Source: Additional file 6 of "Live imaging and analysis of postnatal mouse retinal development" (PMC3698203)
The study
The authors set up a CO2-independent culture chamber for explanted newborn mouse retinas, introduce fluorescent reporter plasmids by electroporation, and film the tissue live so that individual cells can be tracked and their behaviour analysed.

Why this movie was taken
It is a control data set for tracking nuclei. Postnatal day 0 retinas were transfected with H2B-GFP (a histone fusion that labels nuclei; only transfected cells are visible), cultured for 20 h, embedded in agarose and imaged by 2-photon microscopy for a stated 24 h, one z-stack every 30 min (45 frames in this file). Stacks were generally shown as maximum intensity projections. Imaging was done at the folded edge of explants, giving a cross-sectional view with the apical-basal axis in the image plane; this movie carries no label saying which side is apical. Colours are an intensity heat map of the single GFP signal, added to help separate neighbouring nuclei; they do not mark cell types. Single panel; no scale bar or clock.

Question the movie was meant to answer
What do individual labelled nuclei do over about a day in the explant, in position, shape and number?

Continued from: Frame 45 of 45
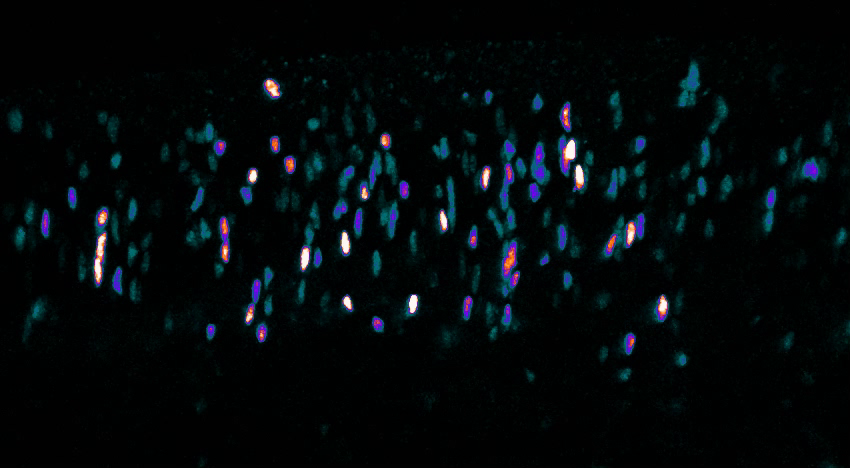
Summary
The newborn retina's neuroblastic layer packs progenitors and newborn neurons into narrow radial columns, where they continually rearrange their nuclei. H2B-GFP nuclei moved both edgeward and inward throughout. In most 30-minute steps a nucleus barely moved; now and then it jumped about half a length or more, occasionally a full length, and one step did not predict the next. Close neighbours' moves were almost uncorrelated, which rules out simple tissue drift but cannot separate forces made within each cell from jostling. Larger moves were somewhat more often edgeward than inward.

Progenitors divided at or near one edge. One nucleus climbed, rounded and split at about 9 h by frame count; another rose, rounded and probably divided at about 14 h; a third split into two side-by-side bodies at about 17 h; and two more divided beside each other at about 18.5–19 h, with a further probable division nearby. Two last nuclei compacted there at the end without visibly separating. These events support the edge being apical and fit interkinetic nuclear migration, known from other work. One nucleus near the edge probably fragmented at about 4.5–5.5 h. Most labelled nuclei stayed spindle-shaped in the broad band throughout.

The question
The movie answers partly. Position is answered clearly: individual nuclei travel radially in both directions, in bursts with pauses. Shape is answered fairly well: most are elongated, some stretch while passing, and dividing nuclei round and compact at the edge (frames 18–19, 27–29, 36–39; probable entry in 44–45). Number is answered only in part. Four divisions are convincing (frames 18–20, 34–37 and two in 37–42), one is well supported (29–33) and one is probable (37–39). Overlap, fading and changes in depth prevent a reliable total and repeatedly mimic divisions or losses. One death is probable (frames 10–15), because a beaded nucleus left a small sphere and no daughters. Without cell-type markers, fates remain unknown. The 45 frames nominally span 22 h, but the steps from frame 9 to 10 and 23 to 24 show unusually large changes, as if imaging paused or the field or settings changed, so the true span may be nearer the stated 24 h.

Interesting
1. Sisters left the edge unequally in all five divisions that could be followed (frames 19–23, 29–33, 35–37 and two in 38–45). This could reflect unequal inheritance of the basal process, different fates or local crowding. Confidence is moderate for the movement, low for the cause. Membrane labelling, 3D tracking and later fate staining would test it.

2. Compact, bright nuclei near the edge sometimes turned inward without visible division (frames 13–16 and 20–23). They may be newborn photoreceptors or progenitors that had not entered mitosis. In other mouse retinal explants, post-mitotic rod nuclei make fast, dynein-1-dependent edgeward moves and drift back slowly, probably pushed by neighbours (PMC8356022), while zebrafish retinal progenitors move mostly at random except around mitosis (PMC2791877). Confidence is moderate that no division occurred, low on identity. Cell-cycle and Crx reporters imaged together would distinguish them.

3. Recognisable divisions were commoner late: one in the first half of the movie, the rest in the second. This could mean recovery from mounting, a partly synchronised electroporated cohort, brighter reporter making mitoses easier to see, or chance. Confidence is low because events are few and some early dim mitoses may be missed. Phospho-histone H3 counts in explants fixed at matched times, mounted and unmounted, with EdU pulses in transfected cells, would test this.

